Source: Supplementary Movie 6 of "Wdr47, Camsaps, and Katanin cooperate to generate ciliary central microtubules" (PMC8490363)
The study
The authors use cultured mouse ependymal cells (mEPCs), which carry many motile cilia, to study Wdr47, the microtubule minus-end-binding Camsaps and the microtubule-severing enzyme Katanin in relation to the central pair of microtubules in the cilium.

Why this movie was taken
It compares ciliary motility in three co-expression conditions. All cells are Wdr47-/- and were infected with lentivirus to express GFP-Camsap1 together with Centrin1-RFP (left, control), RFP-p60 (middle, Katanin p60) or RFP-p60 K257A (right, a point mutant used as a dominant inhibitor of Katanin). Cells were filmed live at day 10 after serum starvation. The movie opens on grayscale fluorescence; green arrowheads there apparently mark GFP-positive cells. The later transmitted-light-type view shows the cilia; red-and-green arrowheads mark co-expressing cells. Tags only identify expressing cells; they do not report beating. Recorded at 140 frames per second, played at 10; the printed clock reaches 693 ms. No scale bar is visible in the frames supplied.

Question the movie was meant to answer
How do the cilia of the marked cells move in each condition, and does the movement differ between the panels?

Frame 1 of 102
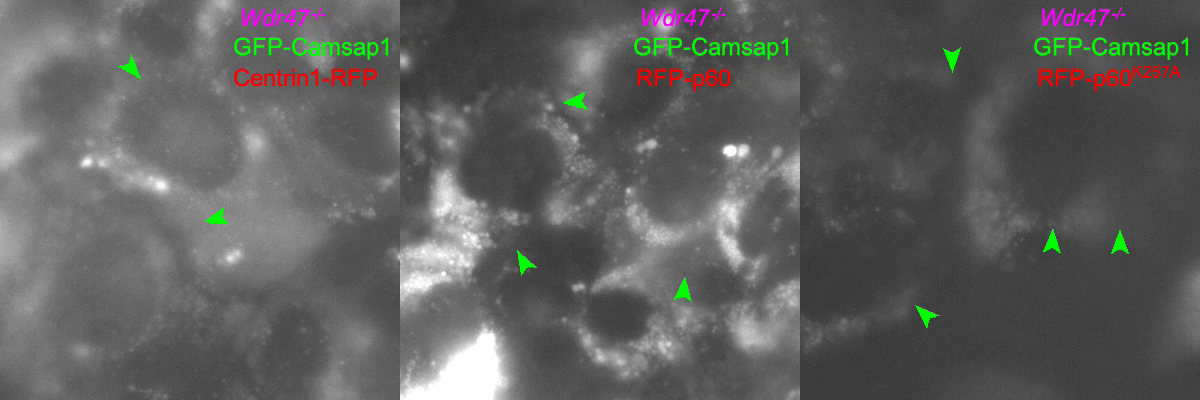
Ependymal cells line the brain ventricles, and each grows dozens of motile cilia from basal bodies at its apical surface to drive cerebrospinal fluid. Each cilium normally carries nine outer doublets, whose dynein arms slide them to make bends, around a central pair of microtubules that helps coordinate the dyneins into a planar back-and-forth stroke. Unlike the doublets, the central pair does not grow out of the basal body, so its minus ends need other protection. Camsaps bind and stabilise such ends, while Katanin, through its p60 ATPase, severs microtubules. These cells all lack Wdr47, so the comparison asks whether added Camsap1 supports a normal stroke, and whether extra p60 or the inhibitory K257A mutant changes it.

For now, the frame shows only which cells carry the transgene. The signal, presumably GFP-Camsap1, varies greatly from cell to cell, as expected of lentiviral infection. It is mostly granular cytoplasm around dark rounded areas, probably nuclei, with brighter puncta and a short streak in the Centrin1 control. The close-up in the p60 panel shows dense granules in some cells beside nearly dark neighbours. Axonemes cannot be resolved, so this still image says nothing yet about central pairs or beating.

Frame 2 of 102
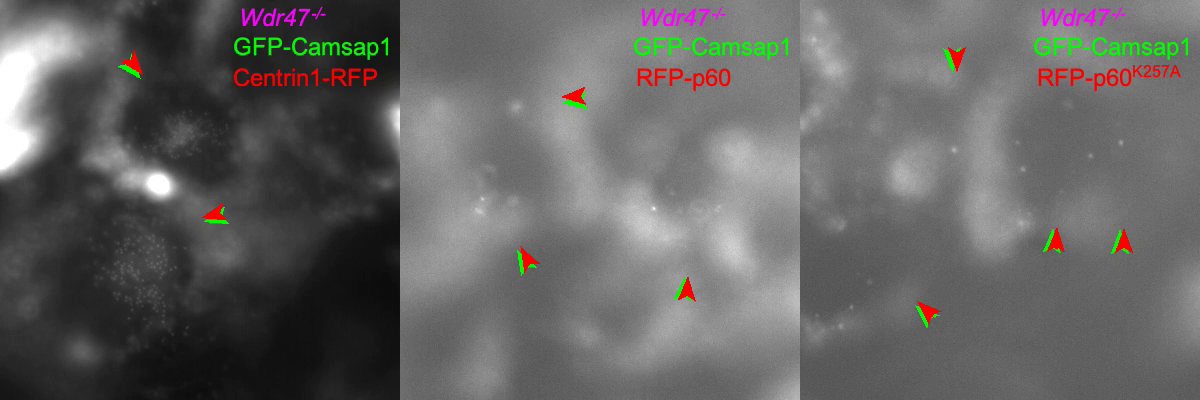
The cells have not changed in behaviour here: the view has switched to what is presumably the RFP channel, showing where each cell puts its second protein. In the control, Centrin1-RFP, a centriole protein, resolves into two patches of fine puncta, one dense and one smaller, beside the arrowheads. These are almost certainly the basal bodies of multiciliated cells, so these cells have amplified their centrioles despite lacking Wdr47. The patches overlie the dark rounded areas seen before, which fits an apical basal-body field above a nucleus.

RFP-p60 and RFP-p60 K257A instead give mostly diffuse haze with scattered dots, as expected of a largely cytoplasmic enzyme. Katanin works as a hexamer, so K257A probably inhibits it by joining normal subunits in defective complexes. The elongated cell in that panel is bright in both channels, consistent with co-expression. Neither image reports severing activity or beating.

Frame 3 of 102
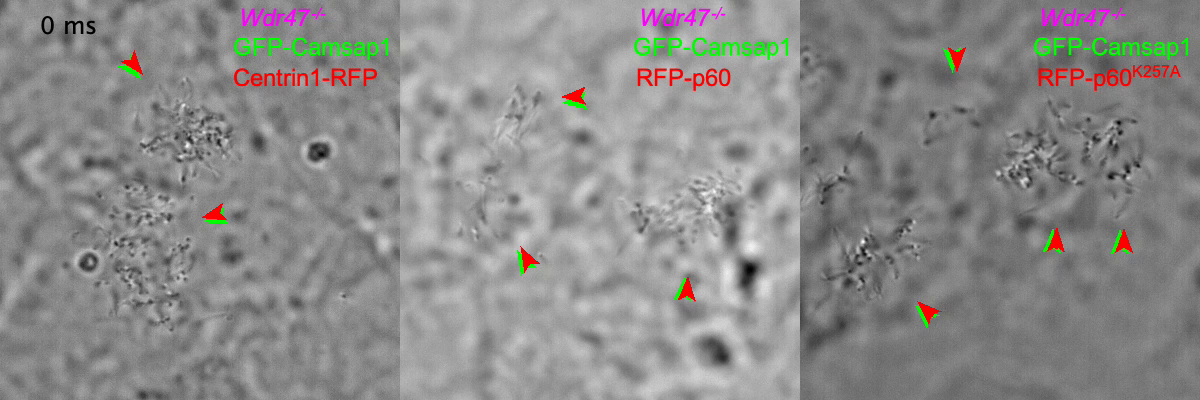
The marked cells have all built cilia: as the view switches to transmitted light at 0 ms, tufts of fine shafts stand out by refraction beside every arrowhead. In the Centrin1 control, the two tufts lie over the two patches of Centrin1-RFP puncta, which supports reading those patches as basal-body fields. Neither loss of Wdr47 nor either form of p60 has therefore blocked ciliogenesis in these cells. This fits doublets being templated by basal bodies, while the central pair has to form separately.

Two p60 cells and the uppermost K257A cell carry sparse tufts, but other marked cells in the same panels are well ciliated, so maturity or focus could explain this as easily as Katanin.

Within tufts, the shafts point in varied directions, and many show as dark dots, probably tips or cilia seen end-on. One instant cannot separate a planar stroke from rotation, the motion mammalian multicilia adopt when they lose the central pair (PMC12979858), or from immobility.

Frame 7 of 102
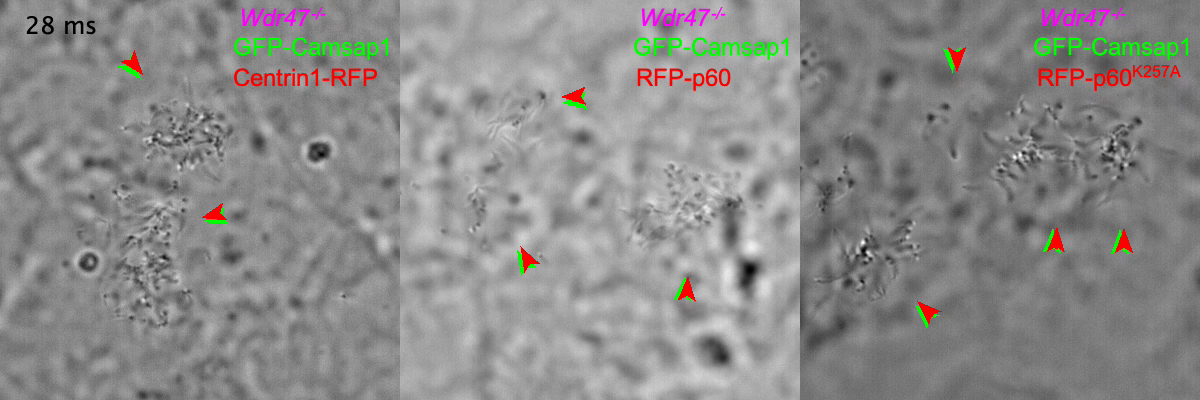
The cilia are motile in all three conditions, so dynein-driven doublet sliding is working without Wdr47 and with either form of p60. Shafts within the tufts change tilt and length from one 7 ms step to the next while nearby debris stays put, which rules out stage drift.

In the control, the upper tuft shifts sideways, suggesting that many of its cilia lean together. In the best-ciliated p60 cell, oblique shafts give way to more dots, probably as cilia tilt toward the viewing axis. In the paired K257A cells, one tuft splays outward on several sides while its neighbour draws into a tighter cluster, so these cells are not moving in step.

The uppermost K257A cell is the easiest to read, because its few cilia barely overlap. One tip travels steadily along a shallow curve as its shaft lengthens, and a second tip, in the same cell, slides along its own curve and starts to turn.

Mouse ependymal cilia beat at about 11 Hz in brain slices (PMC2791093), some 90 ms per cycle, so 28 ms probably covers only part of one. What matters is whether each tip comes back along its outgoing line, as in a planar stroke, or by another side, as in rotation. That cannot yet be told, nor can the panels be ranked.

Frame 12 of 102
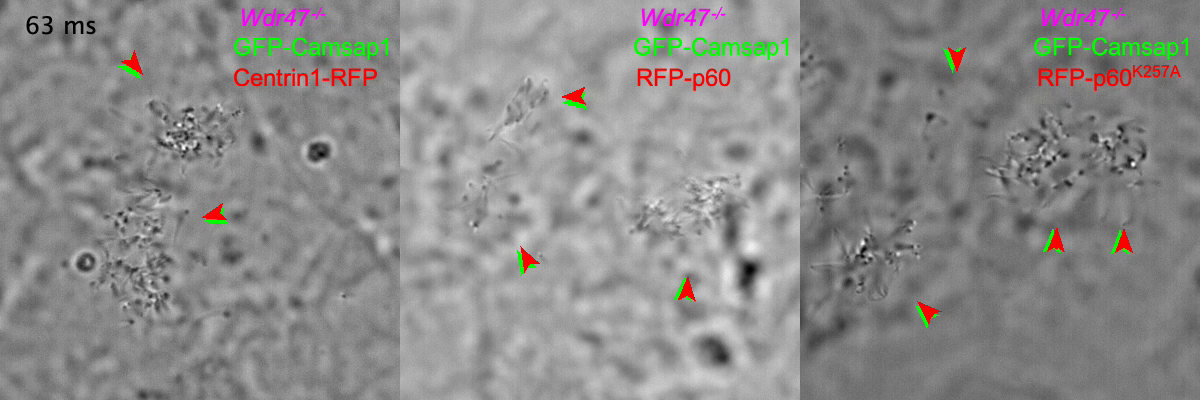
The cilia keep bending through another 35 ms, with different cells in different phases, as expected when each axoneme runs its own cycle of dynein activation and is only loosely coupled to its neighbours through fluid.

In the uppermost K257A cell, the lower tip reaches the far end of its path by about 42 ms and starts back, but along the opposite side from the one it went out on, while its shaft becomes harder to see. The upper tip also rounds a corner and climbs the other side of its path. Both turns are clockwise in this view. A planar stroke would send the tip back over its own line, so this leans toward rotation, although only about half a circuit has been seen.

In the best-ciliated p60 cell, a broad field of dots and shafts progressively draws into a narrower, oblique band, so many cilia there are probably leaning over together. In the paired K257A cells, compact clusters loosen instead, and dots in the left cell come to surround a clearer centre; this is an arrangement of many cilia, not the path of one. The lower-left K257A tuft largely keeps its outline.

In the Centrin1 control, both tufts rearrange, the upper one drawing from a wide fan into a compact cluster. No control or p60 cilium has yet been followed through a cycle.

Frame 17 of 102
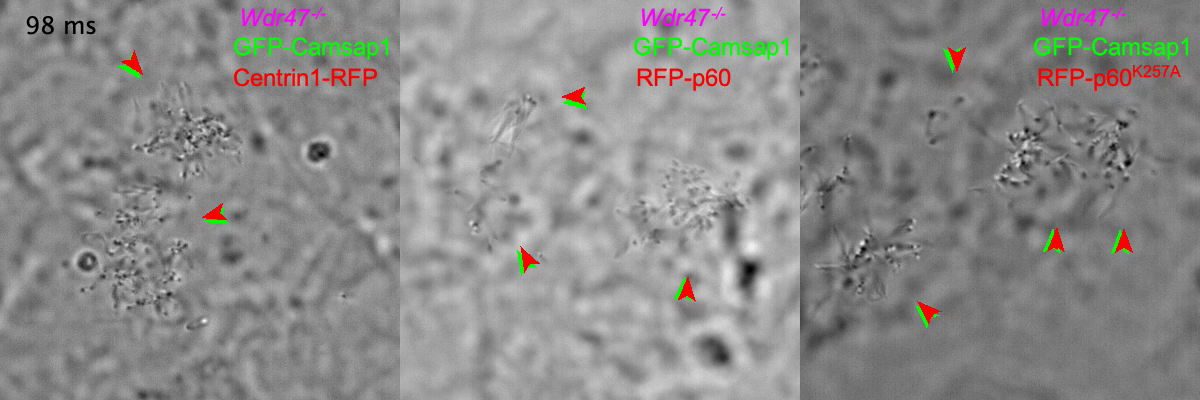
Individual cilia with the inhibitory p60 are now seen to rotate. In the uppermost K257A cell, the lower tip comes back to its starting point by about 91-98 ms, having gone out along one side and returned along the other: a closed, clockwise ellipse, roughly half as wide as it is long. At the outer margin of the right of the paired K257A cells, another tip closes a narrower clockwise loop by about 84-91 ms. Dyneins there are switching on in succession around the axoneme rather than in two opposed groups, which is how cilia without a central pair move in other work (PMC12979858).

The control gives a contrast. An isolated cilium at the margin of its lower tuft, its tip held at the outer end until about 63 ms, sweeps inward along a nearly straight line by 84 ms; the return is still to come.

The best-ciliated p60 cell appears to complete a cycle, opening from its oblique band at about 77 ms into a broad field by 98 ms, much as at 28 ms. One beat there takes about 70 ms, or roughly 14 per second. In the left of the paired K257A cells, the tuft gathers into a tight column by 77-84 ms, then sends shafts outward again. The lower-left K257A tuft changes less.

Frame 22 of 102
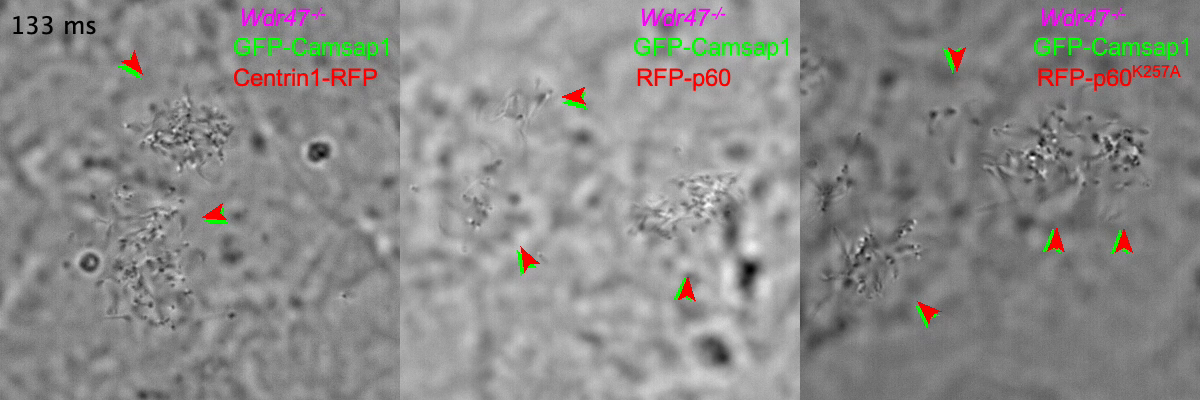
The control cilium and the K257A cilia now show opposite kinds of return. The isolated cilium at the margin of the lower Centrin1 tuft stays at its inner end until about 112 ms, then swings out again by 126-133 ms along the line it came in on, so its stroke is close to planar. In the uppermost K257A cell, the upper tip completes its own closed loop by about 112 ms, nearly round and clockwise like its neighbour's. Cilia can therefore beat back and forth when Camsap1 is added without Wdr47, but some rotate when the inhibitory p60 is present too.

The best-ciliated p60 cell repeats its cycle, which strengthens the estimate of about 70 ms per beat. Its broad field of probable tips at 98 ms narrows by about 112 ms and is again an oblique band of shafts at 133 ms. The sparse upper p60 tuft is clearly motile: its narrow bundle of near-parallel shafts at about 105 ms fans out by 133 ms.

In the paired K257A cells, the left tuft opens with shafts pointing outward on several sides at once, while the right tuft gathers its two clumps into a compact, partly ring-like cluster. Cilia that circle would give just such arrays. In the control, the lower tuft shifts from mostly dots to more oblique shafts as its cilia tilt.

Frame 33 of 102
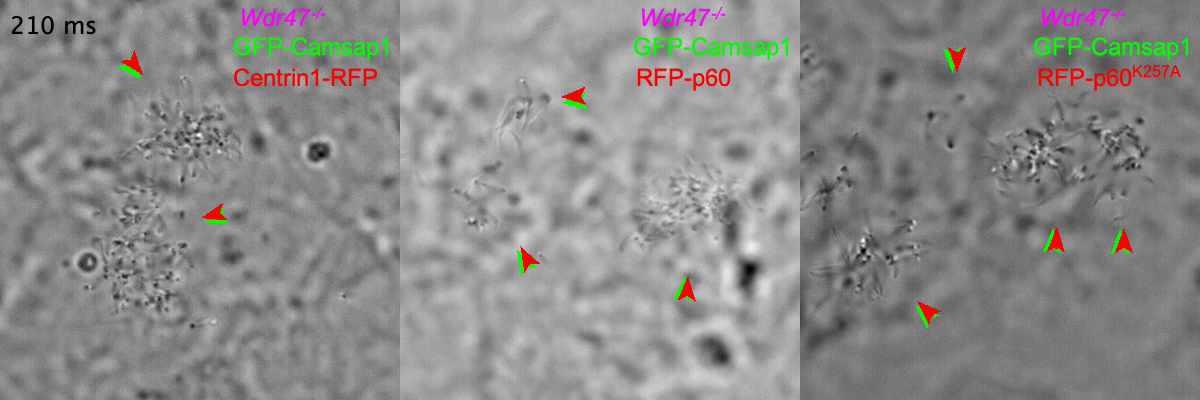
The cells differ in tempo as well as in stroke. The left of the paired K257A cells draws into a tight oblique column at about 154-161 ms, as it did near 77-84 ms, then throws long shafts outward by 182 ms and shortens them again by 210 ms: one beat in roughly 75 ms. The p60 cell is close, its band narrowing again near 196-203 ms. The upper control tuft is slower: it is compact again at about 161-168 ms, some 100 ms after it was at 63 ms. Yet in the uppermost K257A cell, whose lower tip finishes its second clockwise circuit by about 190 ms, a lap also takes nearly 100 ms. Beat rate therefore does not sort by condition, and the inhibitory p60 has not generally slowed dynein cycling.

Path does separate these cilia. The isolated control cilium holds its outer position until about 182 ms and then sweeps inward by 203 ms along the same line as before.

The right of the paired K257A cells opens into an arc, splits into clumps by 196 ms and re-forms a ring-like array. The lower-left K257A tuft largely keeps its fan, suggesting weaker or less synchronised bending. In the sparse upper p60 tuft, near-parallel shafts curl into arcs by 210 ms, showing strong bending.

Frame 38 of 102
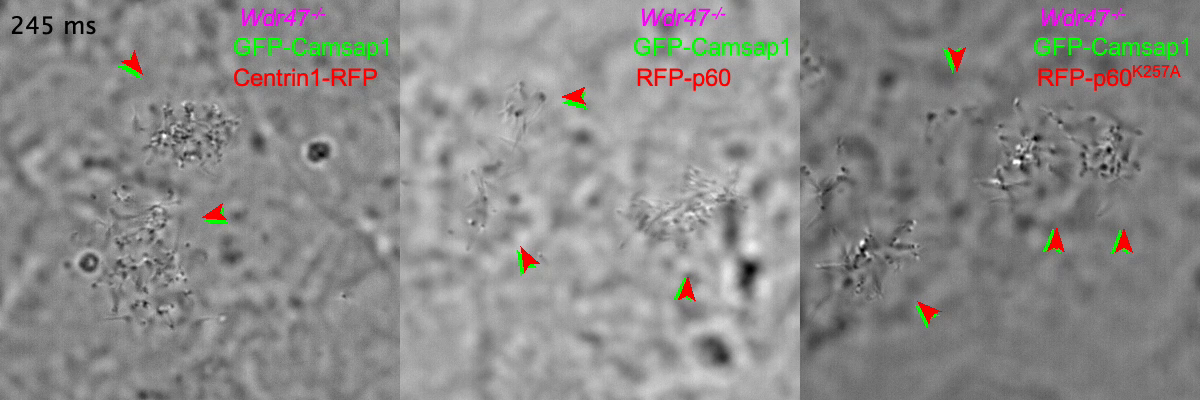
The left of the paired K257A cells reaches its gathered phase again, closing from a radial array at 210 ms into an oblique column by about 231-238 ms. Earlier columns came near 77-84 and 154-161 ms, so three roughly evenly spaced phases support a beat of about 75 ms and sustained dynein cycling despite the inhibitory p60. Its right neighbour narrows near 224-231 ms and reopens into a rounded field by 245 ms, keeping about the same offset as before.

In the uppermost K257A cell, the upper tip completes a second closed, clockwise loop by about 224 ms, in step with its first at about 112 ms per lap. Its neighbour runs faster, so cilia on one cell rotate the same way but each at its own rate.

The isolated control cilium reaches its inner end at 210 ms and dwells there with a curved shaft until about 238 ms before starting out again. This pause and reversal at the end of a line is what a planar stroke looks like, and none of the circling K257A tips does it.

The best-ciliated p60 cell swings back toward its oblique band, broadly on its earlier schedule, and the curled cilia of the upper p60 tuft start to draw into a narrower bundle. In the control, the upper tuft draws its shafts into a more compact cluster while the lower extends shafts at its margin.

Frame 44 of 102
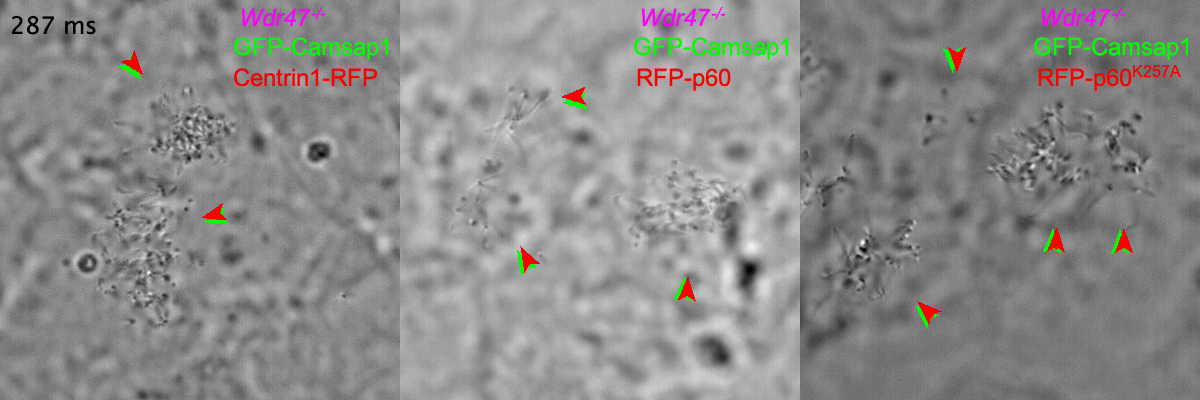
The paired K257A cells are going through their outward phase, bending their cilia strongly. In the left cell, the gathered column opens and long curved shafts reach out on both sides by about 266-273 ms, then shorten into a dense field of short shafts and tips by 287 ms. The previous cycle ran in the same order with similar delays, so dyneins are still producing large, repeated bends despite the inhibitory p60. The arcs run in several directions at once, as expected if these cilia rotate like those of the uppermost cell. There, the lower tip closes its third clockwise ellipse by about 287 ms.

The right neighbour tilts from a rounded field into shafts and separates into two clumps from about 266 ms, about one cycle behind its previous split near 196 ms.

The isolated control cilium swings back out along its line by 259 ms and stays there, completing a second cycle of about 125 ms. The upper control tuft is again compact at about 259-266 ms, the third such phase at intervals of roughly 100 ms. Its cilia therefore share a regular rhythm, probably through coupling in the fluid, even though they lack Wdr47.

The best-ciliated p60 cell holds its oblique band until about 266 ms, then opens, again close to a 70 ms cycle. The lower-left K257A tuft changes little.

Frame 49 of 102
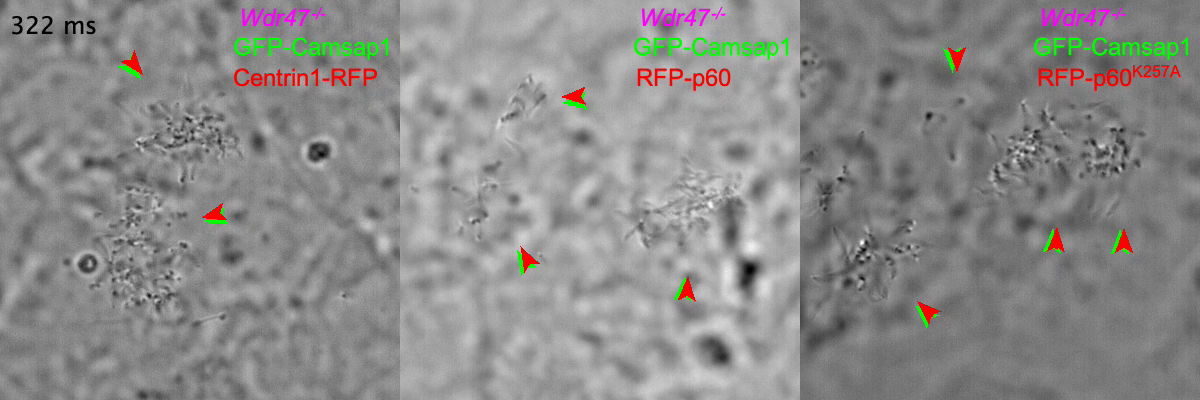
The left of the paired K257A cells draws in again, closing its outward array into an oblique column by about 301-308 ms and starting to loosen by 322 ms. Its beat stays near 75 ms, so the inhibitory p60 is not visibly slowing dynein cycling in this cell. Its right neighbour rejoins two clumps through an arc into a rounded field, at an unchanged offset.

One p60 cell does not fit a simple contrast. In its lower sparse tuft, a cilium that has swung down the outer side of its path reaches the far end at about 287-294 ms and returns along the inner side by 308-315 ms, so it loops rather than retracing a line. Either the added p60 does not let every cilium beat in a plane, or Camsap1 expression or maturation lags in this sparse tuft; the movie cannot say which.

The best-ciliated p60 cell returns to its oblique band by 315-322 ms, near 70 ms per cycle, and the near-parallel shafts of the upper p60 tuft curl into arcs. In the Centrin1 control, the isolated cilium waits at its outer end until about 315 ms and then begins to sweep inward on its usual line. The upper tuft extends fine shafts on opposite sides as the lower returns to tips.

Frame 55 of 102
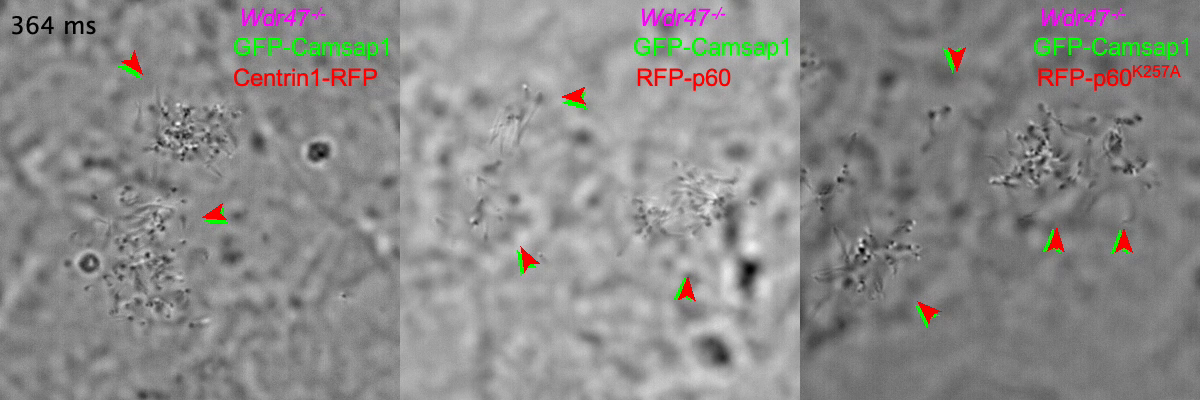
The left of the paired K257A cells goes through its outward phase again. Its column opens by 329-336 ms, long curved shafts sweep out on several sides, and by 357-364 ms they have shortened into a dense field of tips. The same order was seen near 182 and 266-273 ms, so dyneins keep producing large bends on a stable cycle despite the inhibitory p60. The right neighbour tilts from its rounded field and splits into two clumps by about 343-350 ms, which favours a steady offset between the two. In the uppermost K257A cell, the upper tip closes its third clockwise loop at about 336 ms, so rotation there is a lasting gait and not a single stray sweep.

In the Centrin1 control, the isolated cilium has swept inward along its line by 329-336 ms and dwells there with its shaft curved, about 125 ms after it last did so. The upper tuft spreads near 329 ms and is compact again by 364 ms, still about 100 ms per cycle, while the lower tuft runs a little slower. Control cells thus beat regularly but more slowly than the paired K257A cells or the best-ciliated p60 cell.

That p60 cell opens its band into a broad field by 343 ms, then shows more oblique shafts.

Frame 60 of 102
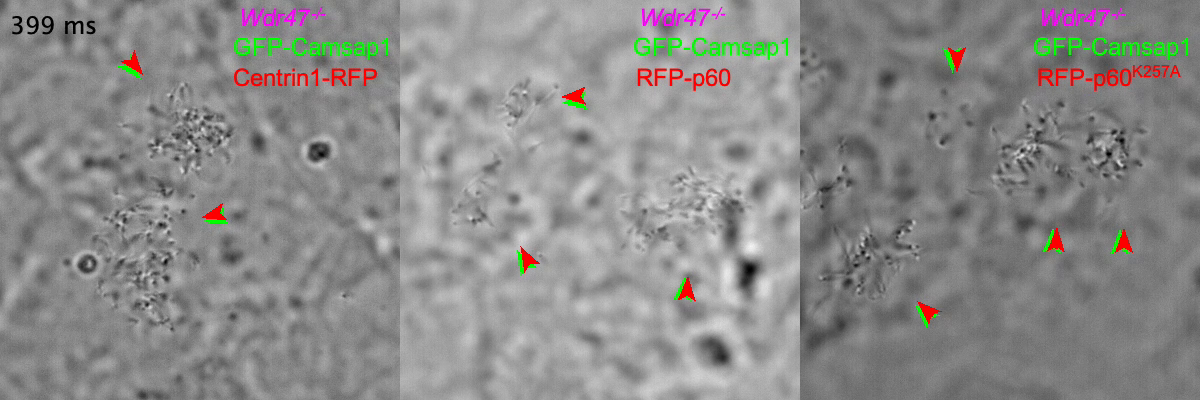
The left of the paired K257A cells completes another cycle: its dense field of tips closes into an oblique column by about 378-385 ms and is loosening by 399 ms. This fifth gathered phase shows that its dyneins keep a stable rhythm despite the inhibitory p60. Its right neighbour closes from an open arc into a rounded field by 385-392 ms, so the two cells keep a roughly steady offset.

Rotation is visible in more than one cell. At the upper edge of the left tuft, a shaft turns from oblique to nearly upright between about 364 and 385 ms, and the lower tip of the uppermost K257A cell finishes its fourth ellipse at about 385 ms. In the lower sparse p60 tuft, the looping cilium again descends one side by 385 ms and comes back along the other by 399 ms, about 90 ms after its last loop. The isolated control cilium instead reverses at its inner end and is back at the outer end by 392 ms on the same line.

The best-ciliated p60 cell returns to its oblique band by about 385-392 ms, still near 70 ms per cycle, while the upper p60 tuft's parallel shafts shorten into a compact, partly curled group. In the Centrin1 control, the lower tuft returns mostly to tips and the upper extends fine shafts.

